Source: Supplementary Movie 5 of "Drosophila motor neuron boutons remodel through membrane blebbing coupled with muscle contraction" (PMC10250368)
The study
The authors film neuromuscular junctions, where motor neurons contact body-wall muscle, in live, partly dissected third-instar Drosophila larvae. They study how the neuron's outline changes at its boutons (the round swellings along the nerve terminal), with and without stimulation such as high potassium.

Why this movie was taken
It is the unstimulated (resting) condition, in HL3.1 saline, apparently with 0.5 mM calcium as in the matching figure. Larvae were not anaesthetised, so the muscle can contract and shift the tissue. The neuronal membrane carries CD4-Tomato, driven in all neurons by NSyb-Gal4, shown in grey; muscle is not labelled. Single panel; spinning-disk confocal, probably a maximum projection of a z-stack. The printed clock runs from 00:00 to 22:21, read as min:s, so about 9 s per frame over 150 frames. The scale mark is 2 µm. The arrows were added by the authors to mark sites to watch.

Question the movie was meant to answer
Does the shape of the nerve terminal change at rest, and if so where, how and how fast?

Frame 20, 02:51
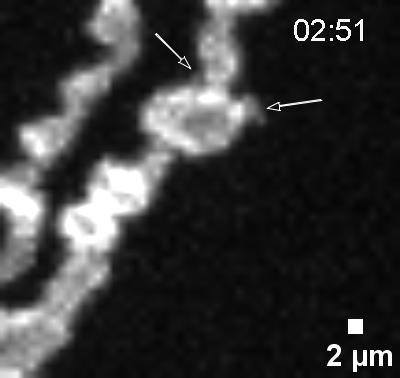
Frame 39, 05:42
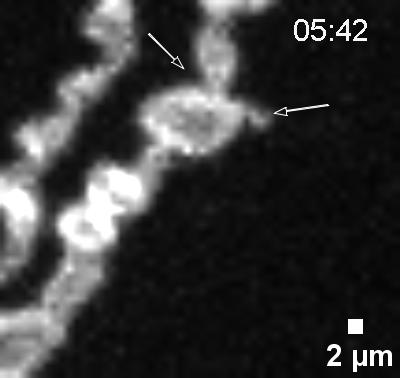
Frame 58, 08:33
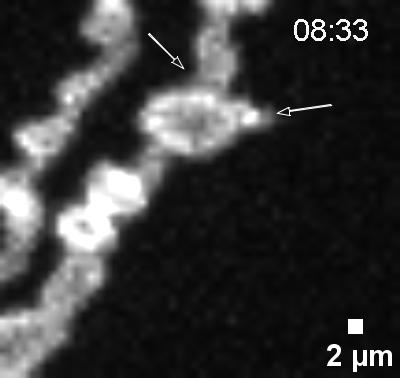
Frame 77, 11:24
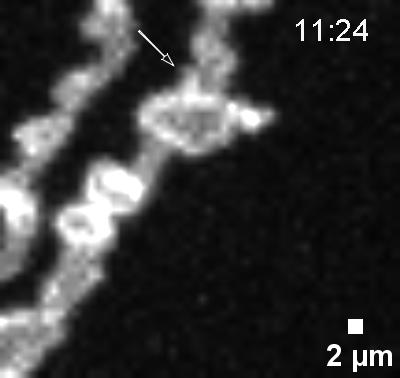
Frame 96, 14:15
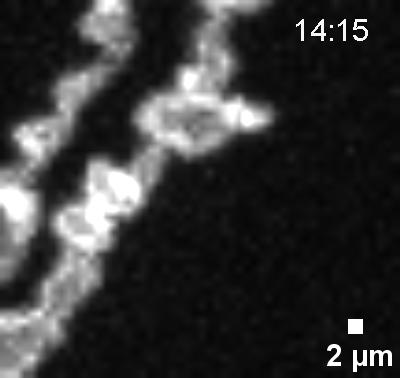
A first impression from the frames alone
Two separate sites on one bouton change almost together: the outer process gains its bright patch as the second outgrowth begins. Frames: the outer process is thin and kinked at 06:54-07:39, then holds a compact bright CD4-Tomato patch by 08:15-08:33. In the same interval a low mound or haze appears on the bare margin, and a nub stands there at 08:51. Neighbouring boutons form nothing comparable. Inference: a signal shared across the bouton, such as a rise in internal pressure, a calcium event, a drop in cortical tension or a release of membrane reserve, could have acted at two weak points. Two sites in one bouton may be coincidence, and a small tilt of the bouton could have exposed both.

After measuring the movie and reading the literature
Two nearby outgrowths start separately, not together
On one resting nerve swelling, an existing thin process began to brighten about a minute and a half before a second outgrowth appeared nearby; this one pair gives no evidence of a shared trigger, and does not rule one out.

What cannot be tested comes first. This movie has one membrane label, one projection and one pair of sites, so neither a shared signal nor true independence can be shown.

Both outgrowths are real. With the bouton held still, the outer process gains a compact bright CD4-Tomato patch and a mound rises on the formerly bare margin beside the axon; these are the main changes of frames 54-62. The rest of the outline hardly moves and position does not jump, so tilt or tissue shift is a poor explanation.

They do not start together by the best measure. The process starts to brighten at frame 42 and the mound rises at frame 53. Across five fit windows the gap is 6-14 frames, 54-126 s, and never includes zero; box placement and registration do not change this. Cruder single-step fits give only 2-7 frames, still with the process first. The first reader's sparse frames missed the early, flickering patch at frames 49-54.

A single instantaneous pulse of pressure, calcium or tension is therefore unlikely. The bleach-corrected body signal shows no step in the window, and residuals at the two sites do not rise together. A slow relative loss of 2-4% from the body by the end leaves gradual membrane transfer open. A common state with local delays also remains open.

Chance is sufficient. A bright spot begins in a different bouton at frame 109, so the neighbours are quiet only in the chosen window. Random onsets put a given pair within 11 frames 14% of the time, and the closest of three to five events 38-82% of the time. None of five other movies offered a timeable pair, but they are cropped to single events and were sampled by eye, so repetition is untested.

The paper already shows this bouton in Fig. 1d with both outgrowths marked, says boutons form at rest, and describes bright membrane puncta at the base of new boutons. Fig. 2f and Supplementary Fig. 8a show other resting boutons, one marked outgrowth each. Only the interval between the sites was not found there. The two shapes resemble the filopodial and budding routes described by Vasin and colleagues, which is inference.

Verdict: real outgrowths, already shown by the authors; near but not joint onset in one pair; shared signal not supported and not excluded.

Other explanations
1) Shared bouton-wide trigger acting at once on both sites: about 8%. For: same bouton, overlapping ramps, the small step-fit gaps. Against: gap excludes zero in 5 of 5 fit windows, no bouton-wide step.
2) Shared trigger or state with site-specific delay, or P priming M: about 19%. For: order P then M; slow relative loss from the body. Against: nothing decisive; n=1, no sensor, chance level not small.
3) Muscle movement or tissue shift affecting both: about 5%. For: slow drift of about 13 px over the movie; the paper links outgrowth to contraction. Against: shifts in frames 47-65 stay within about 1 px. Muscle is unlabelled, so isometric contraction is untested.
4) Tilt, focus or projection artefact: about 3%. For: edge sharpness varied (16.6-23.0). Against: rest of outline steady and both outgrowths persist to the end. Not tested in z.

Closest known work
PMC10250368 (source; opened in passages and figures) is nearest: the same bouton and both outgrowths are in Fig. 1d. Left over: only the measured order and gap (P before M by 6-14 frames) for this one pair.
PMC6709223 (opened in passages): two routes of new bouton growth, filopodium then bouton, and rapid budding, filmed at 90 mM KCl. P looks like the first and M like the second (inference); differs in being at rest, and the passages read give no paired timing on one bouton. The source says it never saw boutons emerge from filopodia, while P is thin before it fills, so this resemblance is unsettled.
PMC3989058 (opened in passages; bleb review): pressure may equilibrate slowly, making sites independent, or fast, so that a bleb reduces growth elsewhere; other cell types.

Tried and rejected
Phase-correlation registration was biased to zero by its fixed window; a first direct registration returned nothing; replaced by normalised correlation. Single-step fits rejected as the main measure because both traces are ramps, though they give a smaller gap. Mound height of a check was clipped and was redone. Moment-based tilt test was box-clipped and replaced by angular outlines. A lateral spread of M fitted at frame 96 is used only as a further event in the chance calculation.

